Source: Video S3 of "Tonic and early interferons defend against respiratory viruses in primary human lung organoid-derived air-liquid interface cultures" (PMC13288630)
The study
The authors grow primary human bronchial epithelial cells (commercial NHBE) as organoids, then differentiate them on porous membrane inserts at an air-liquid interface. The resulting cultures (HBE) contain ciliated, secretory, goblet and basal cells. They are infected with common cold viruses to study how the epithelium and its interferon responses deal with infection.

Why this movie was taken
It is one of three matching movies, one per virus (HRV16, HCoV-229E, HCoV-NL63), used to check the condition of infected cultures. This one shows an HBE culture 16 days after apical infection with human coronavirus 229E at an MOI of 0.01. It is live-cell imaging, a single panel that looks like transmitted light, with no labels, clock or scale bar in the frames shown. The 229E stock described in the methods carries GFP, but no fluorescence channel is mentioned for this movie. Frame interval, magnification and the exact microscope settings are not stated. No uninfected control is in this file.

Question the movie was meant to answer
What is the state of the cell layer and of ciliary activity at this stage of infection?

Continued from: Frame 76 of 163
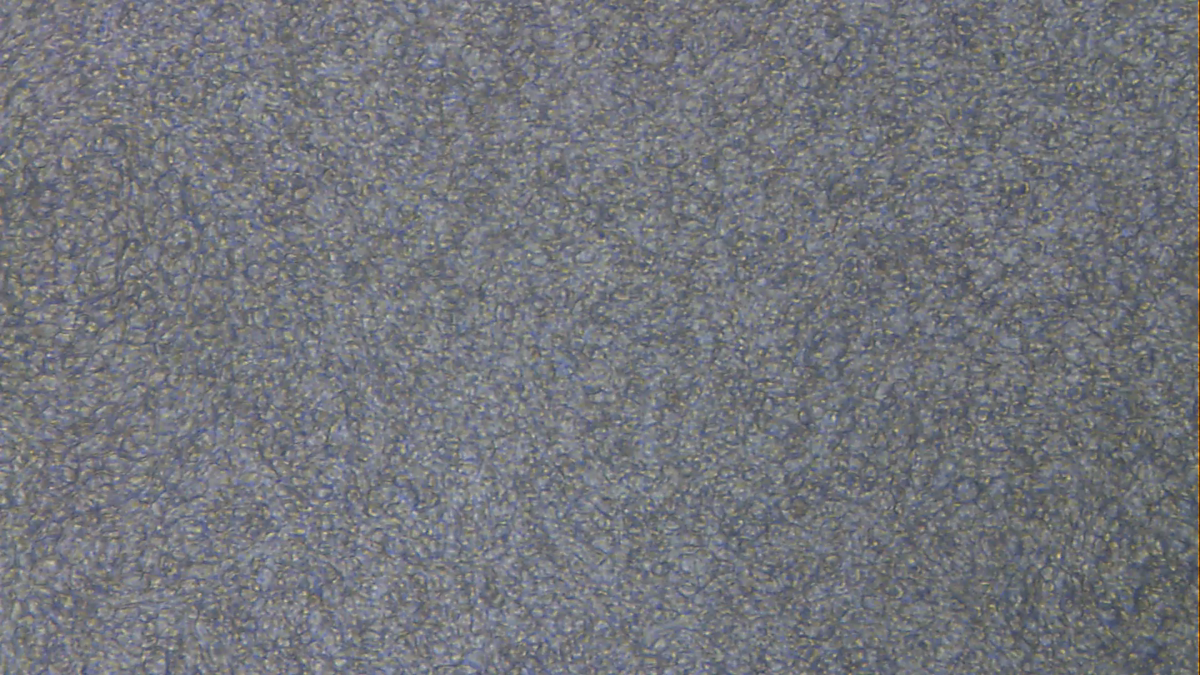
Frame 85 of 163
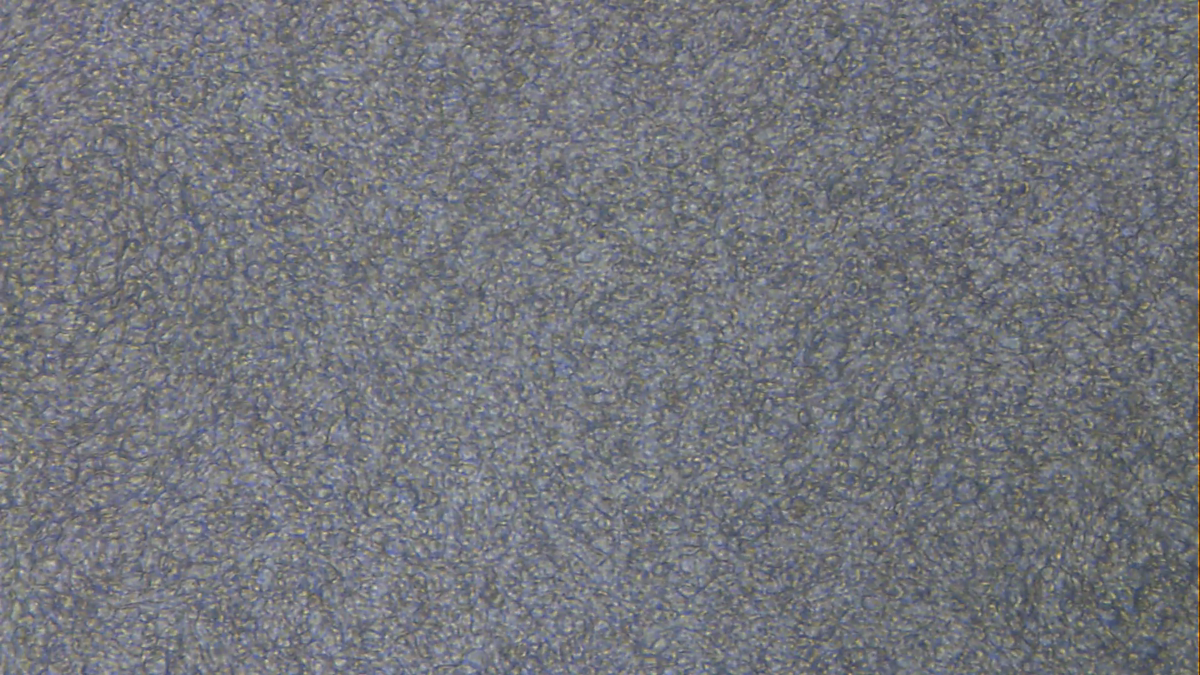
The ciliated cells continue to beat at the same rates, while the contrast lost at frame 76 returns over the following frames. The sheet keeps its outlines and neighbours, and no cell lifts off or leaves a gap. In one rounded outline the new bright arc grows and curls inward from the lower rim.

The frame rate is not stated, so the beat cannot be given in strokes per second. If the movie runs at about 30 frames per second, which is a guess, cycles of three to six frames mean roughly 5 to 10 beats per second. In other work, airway cilia in culture beat at 5 to 17 Hz at 37 °C and at 2 to 5 Hz at room temperature (PMC12193728). The rate would then fit warm, active cilia. Thick or poorly hydrated mucus can also load the stroke, so a culture without virus filmed at the same temperature would be needed to detect any slowing caused by 229E.

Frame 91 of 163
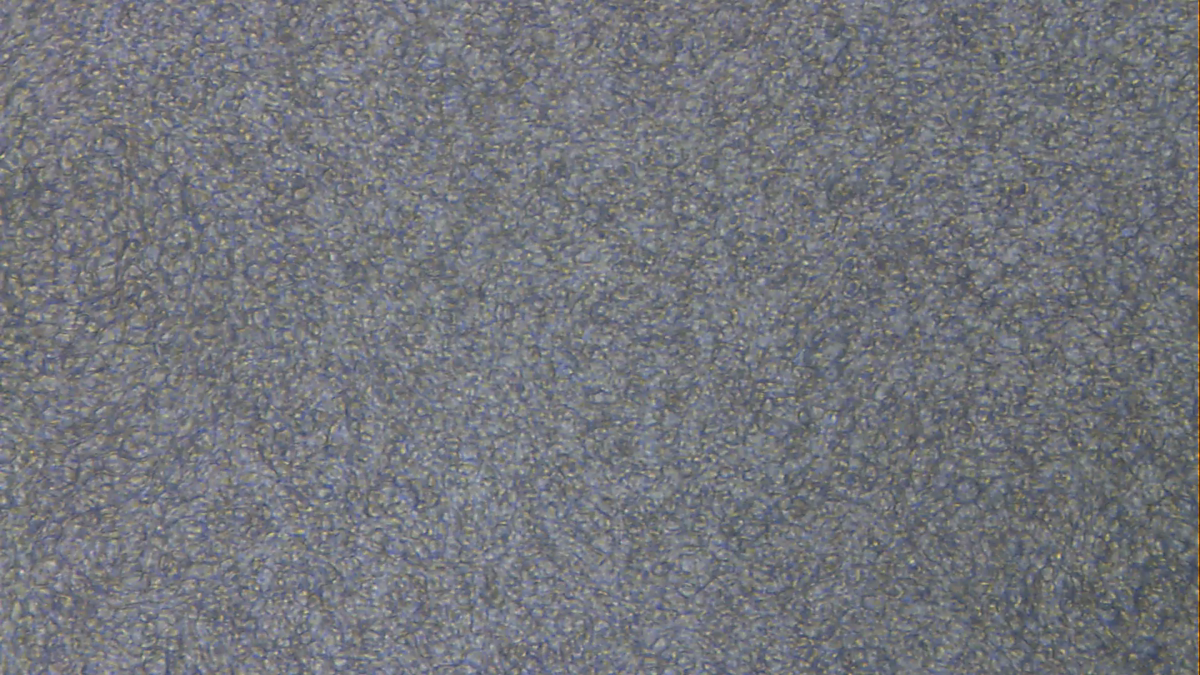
The ciliated cells beat on through these few frames, most active patches passing through one or two cycles. Cilia beat only while the cell supplies ATP to their dynein motors, so the flicker marks living, energised ciliated cells spread through the sheet at day 16. It says less about the cells in the quiet areas between them. The field-wide softening in the last frame keeps to the 15-frame compression schedule.

Cells keep their outlines and neighbours, and none rounds up, lifts off or leaves a gap. In one rounded outline the bright arc draws together into two small bodies near the lower rim.

No fluid front or pool spreads over the cells. In other work, a badly leaking air-liquid culture lets basal medium seep onto its apical side. Its absence here argues only weakly against gross barrier failure, because a thin, even film of liquid would be hard to see and slow seepage would not show over so few frames.

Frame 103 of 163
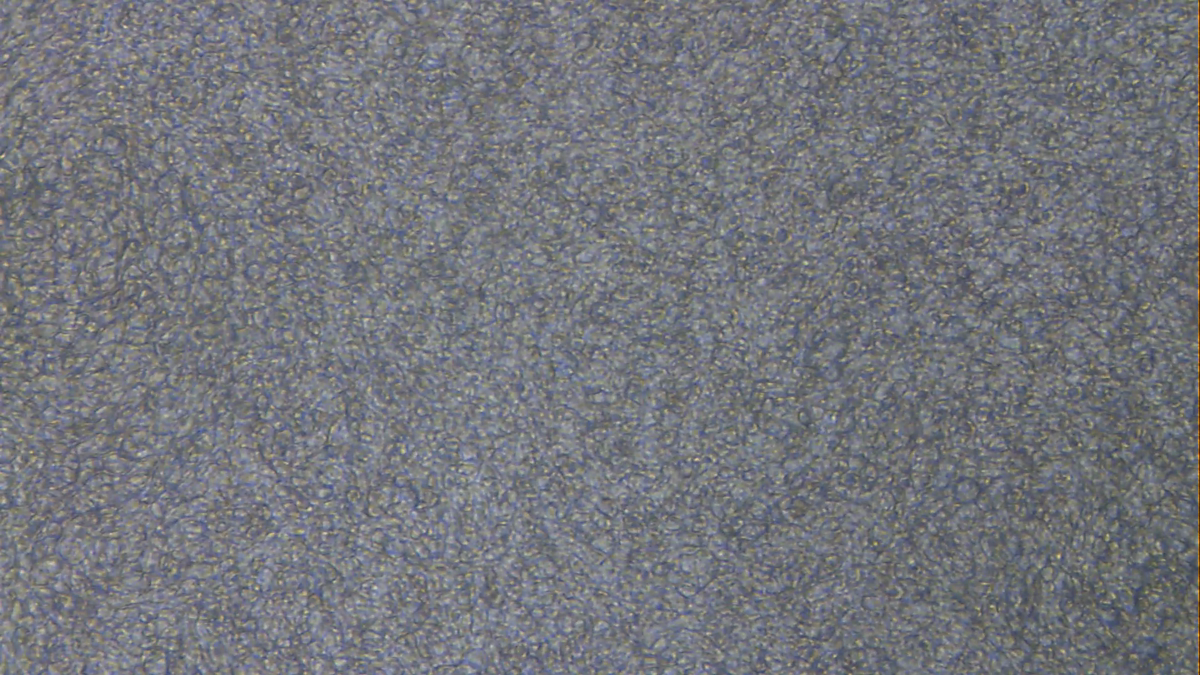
The ciliated cells keep beating, most active patches completing two to four cycles at unchanged rates. In other work, SARS-CoV-2, a related coronavirus, stripped cilia from bronchial cells while the epithelial layer stayed continuous (PMC8285531). Complete loss of that kind has not happened here, because beating tufts remain scattered through the field. Partial loss is still possible: a quiet area could hold cells that lost their cilia, non-ciliated cells, or cilia beating too weakly to detect.

The sheet keeps its outlines and neighbours, and no cell lifts off or leaves a gap. In one rounded outline the pair of refractile bodies near the lower rim reaches its brightest in this interval.

Staining the ciliary axonemes for acetylated tubulin would show whether the quiet areas have cilia, and faster, higher-magnification imaging would show the shape of the stroke.

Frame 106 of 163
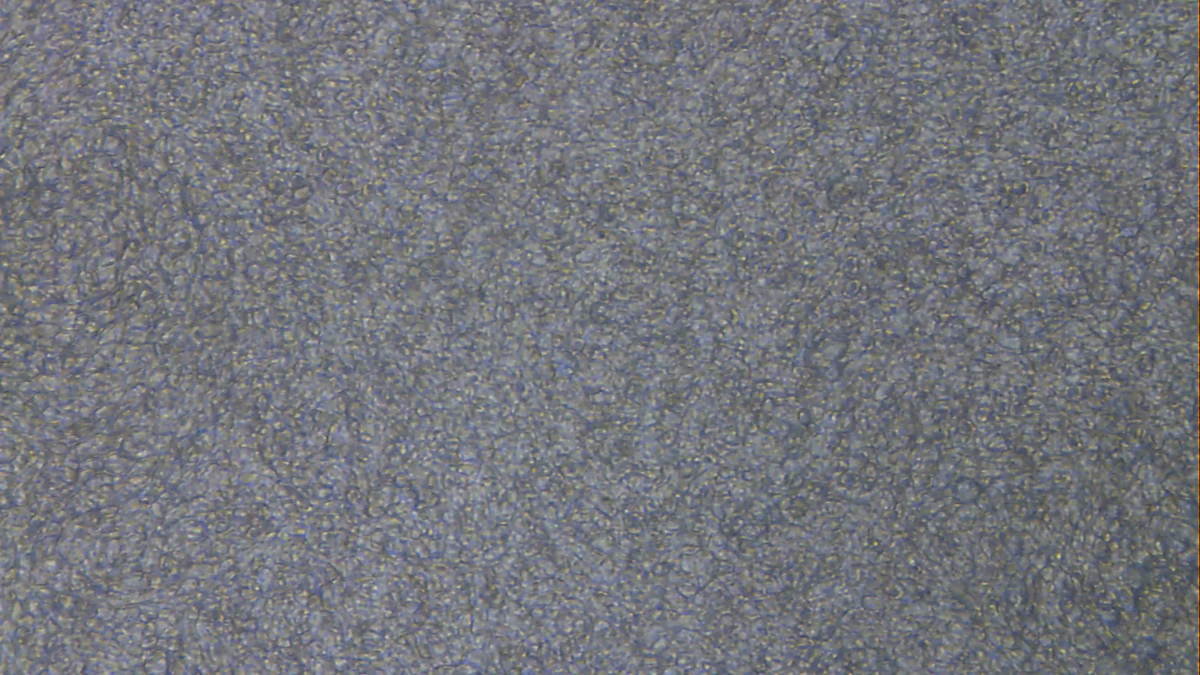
The ciliated cells continue their rhythm over these four frames, too few to show more than about one cycle. The softening across the field in the last frame is again the 15-frame compression schedule and not a change of beat.

Cells keep their outlines and neighbours, and none lifts off or leaves a gap. The sheet still looks attached, with no acute damage.

In other work, the part of the surface where beating is detected differs widely between cultures and with the analysis used, from 17 to 85% in one study of nasal cultures and at most 30% in another (PMC12193728). Scattered beating patches could therefore be this culture's normal state or what remains after infection. Without an uninfected culture from the same donor, neither the active nor the quiet areas can be assigned to 229E.

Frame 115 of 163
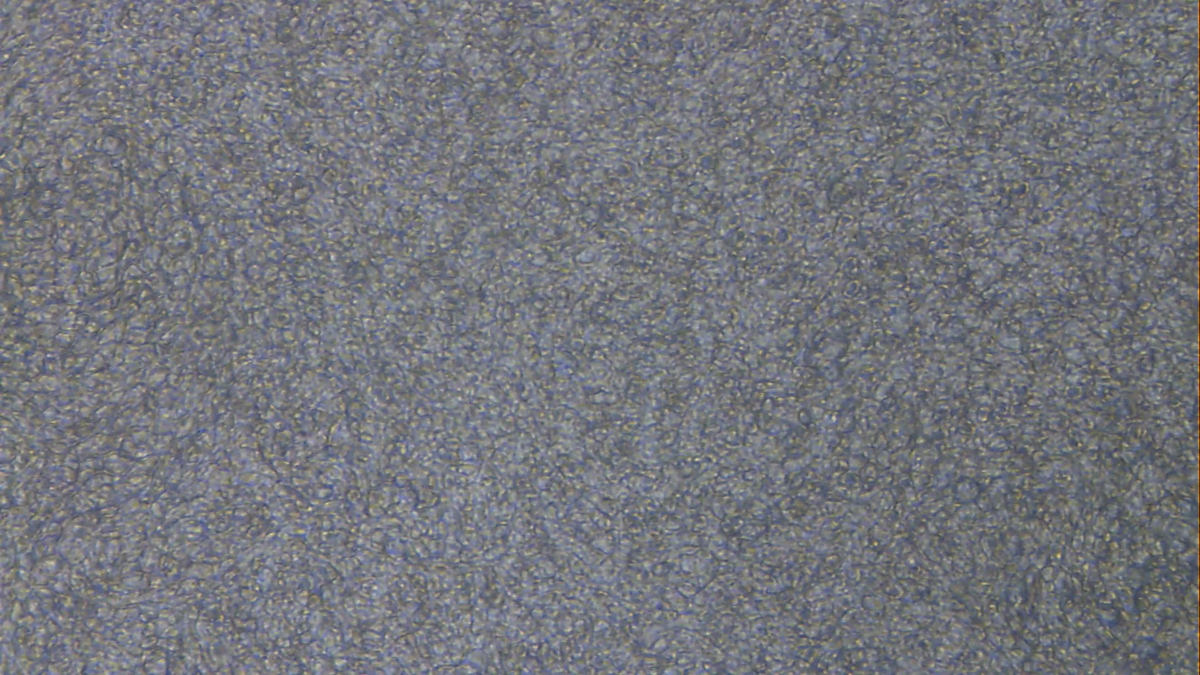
The ciliated cells keep beating at steady rates, patch by patch, and the sheet keeps its outlines and neighbours with no cell lifting off or leaving a gap. In one rounded outline the pair of refractile bodies begins to dim.

The working, intact surface also fits the way coronaviruses leave cells. In other work, they bud into internal membranes between the endoplasmic reticulum and Golgi, then exit in vesicles that fuse with the plasma membrane, so an infected cell can shed virus for some time without bursting. Some cells here, even beating ones, could still be producing 229E while keeping normal outlines. That is only a possibility, and these frames do not show whether any are infected.

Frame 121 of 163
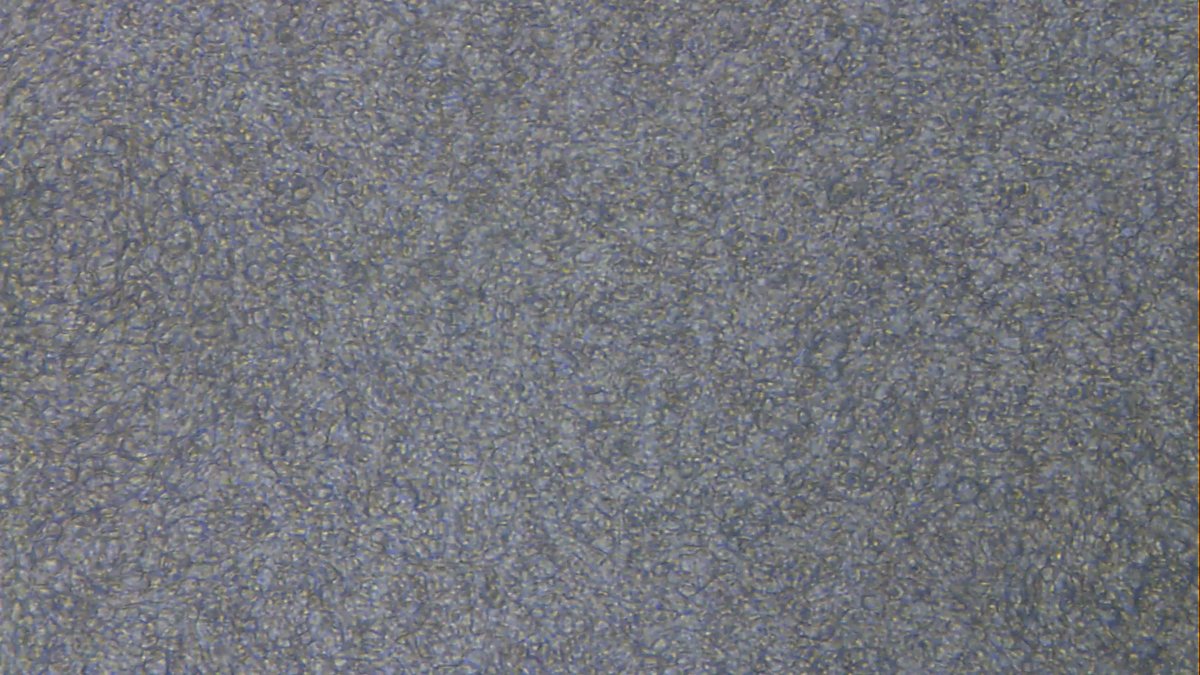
The ciliated cells beat on, and the field then softens in the last frame on the same 15-frame schedule that points to compression. Cells keep their outlines and neighbours, and none lifts off or leaves a gap.

Most of the fine grains are not themselves cilia. They keep their place and shape, and only in some patches does a small rhythmic change ride on top of them. The fixed part could come from domed apices, cell borders, stored mucin granules or deeper structures, since transmitted light passes through the whole layer and its porous membrane. In other work, non-ciliated airway cells carry short, non-beating microvilli. The rhythm, and not the grain, is therefore the sign of a ciliated cell here.

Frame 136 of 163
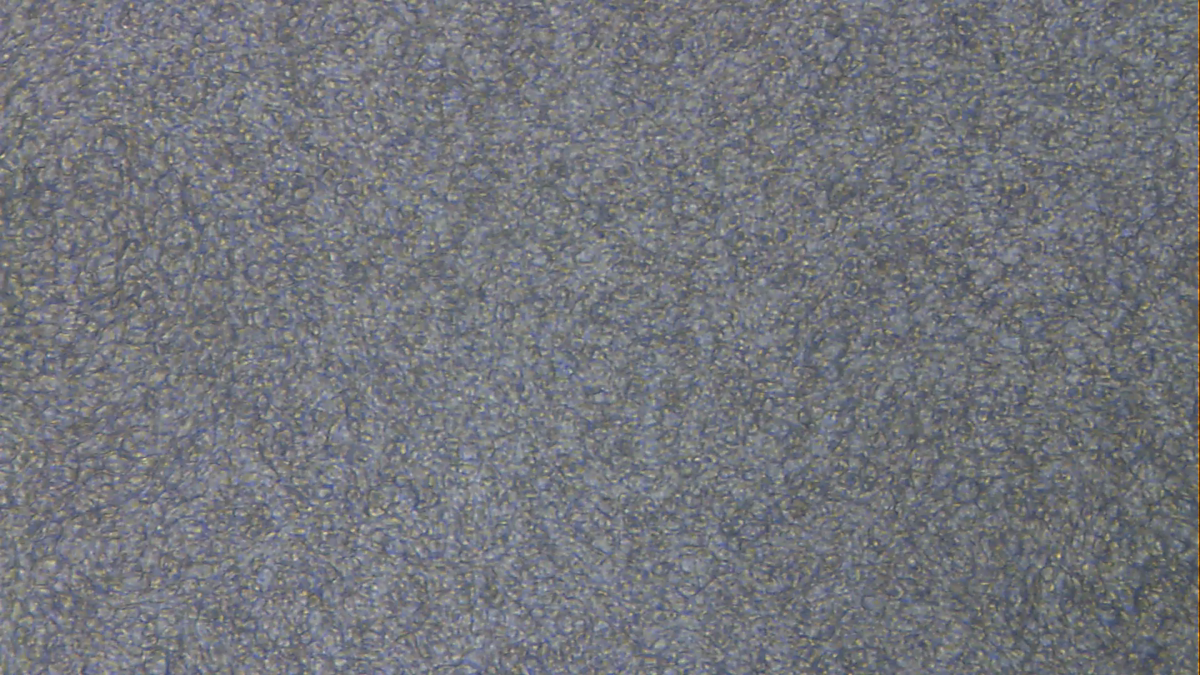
The ciliated cells beat through this interval at the rates they kept before, most active patches completing three to five cycles. No patch visibly fades out or spreads its rhythm over its neighbours. The field softens in the last frame, 15 frames after the previous softening, which is compression.

Cells keep their outlines and neighbours, and none lifts off or leaves a gap. Among the rounded outlines, the pair of refractile bodies in one has faded, while a bright crescent grows along the lower edge of another.

If beating is reduced between the active patches, the virus need not have entered the ciliated cells themselves. In other work, inflammatory signals from neighbouring cells can shift progenitors toward mucus-secreting fates, and SARS-CoV-2 lowered expression of FOXJ1, a master regulator of motile cilia (PMC8285531). Whether 229E had either kind of effect in this culture is unknown.

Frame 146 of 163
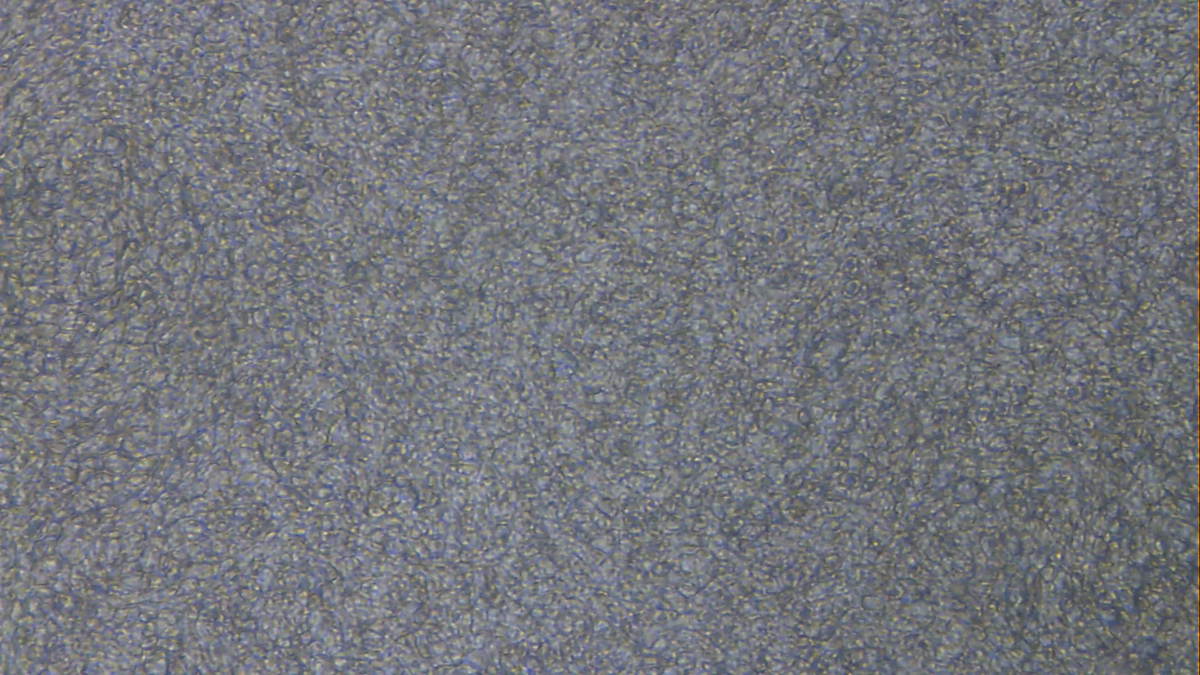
The ciliated cells keep beating, most active patches completing two or three cycles in these frames. If the recording ran at about 30 frames per second, which is only a guess, the interval lasts a third of a second and the beat is roughly 5 to 10 strokes per second. At that sampling each stroke is caught only about three to six times, so the rate can be read but the power and recovery phases cannot be separated. A tuft beating faster than half the frame rate would appear falsely slow.

The epithelium keeps its outlines and neighbours, and no cell lifts off or leaves a gap. The bright crescent along the lower edge of one rounded outline becomes prominent.

The active patches establish that motile cilia work at day 16. How many have been lost or weakened, and whether 229E is responsible, remains open.

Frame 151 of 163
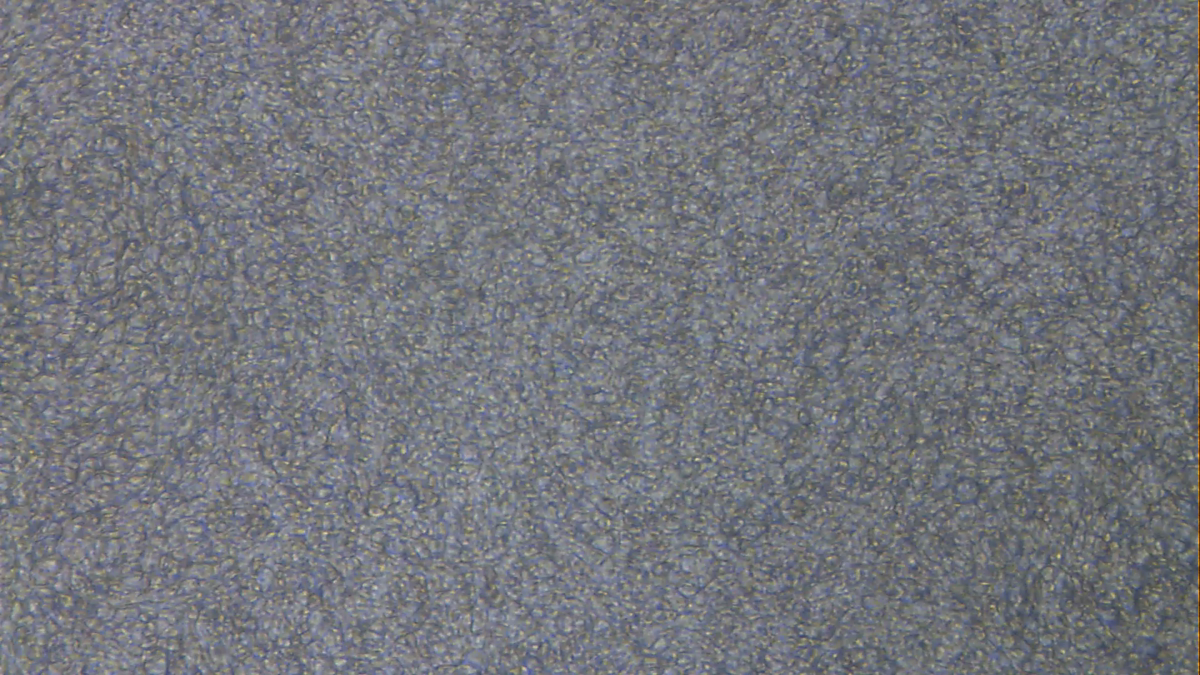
The ciliated cells beat on, most active patches passing through about one or two cycles before the field softens in the last frame on the 15-frame compression schedule. Cells keep their outlines and neighbours, and none rounds up, lifts off or leaves a gap.

An intact layer with working cilia could also reflect how unevenly coronaviruses infect it. A cell needs aminopeptidase N and suitable proteases to admit 229E. In other work on bronchial cultures, cells positive for SARS-CoV-2 spike were patchily distributed and few remained after a week (PMC8285531). If few cells were infected here, their loss could be filled by neighbours and basal cells without leaving a visible scar, and most ciliated cells would never have been touched. That is a guess, since these frames show neither receptor nor virus.

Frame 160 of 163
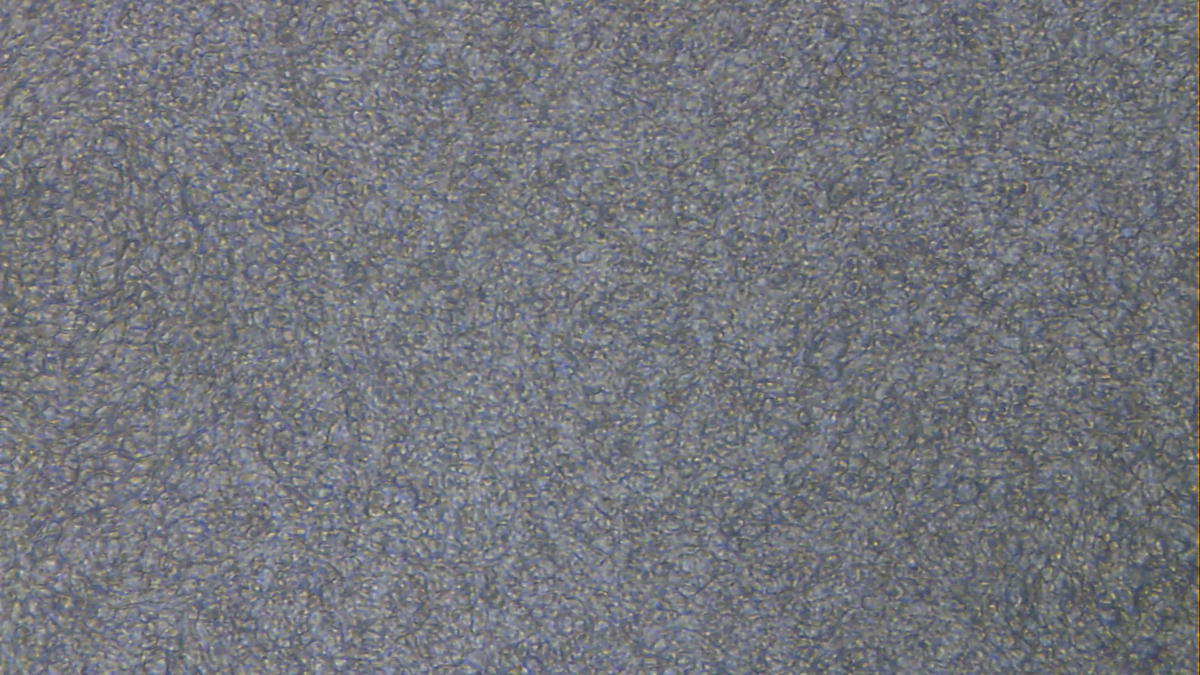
The ciliated cells are still beating as the movie nears its end. The active patches show no overall slowing since the first half, and neighbouring patches still differ in rate. This steadiness is expected over what is probably only a few seconds.

Cells keep their outlines and neighbours, and none rounds up, lifts off or leaves a gap. The layer in this field is therefore both continuous and, in part, mechanically active at day 16, with no acute cell loss while it was filmed.

The flicker is faint because transmitted light passes through the whole layered epithelium and its porous membrane, and this fixed background masks weak ciliary movement. The quiet areas could hold non-ciliated cells, lost cilia or undetected beating, and none of these can be pinned on 229E.

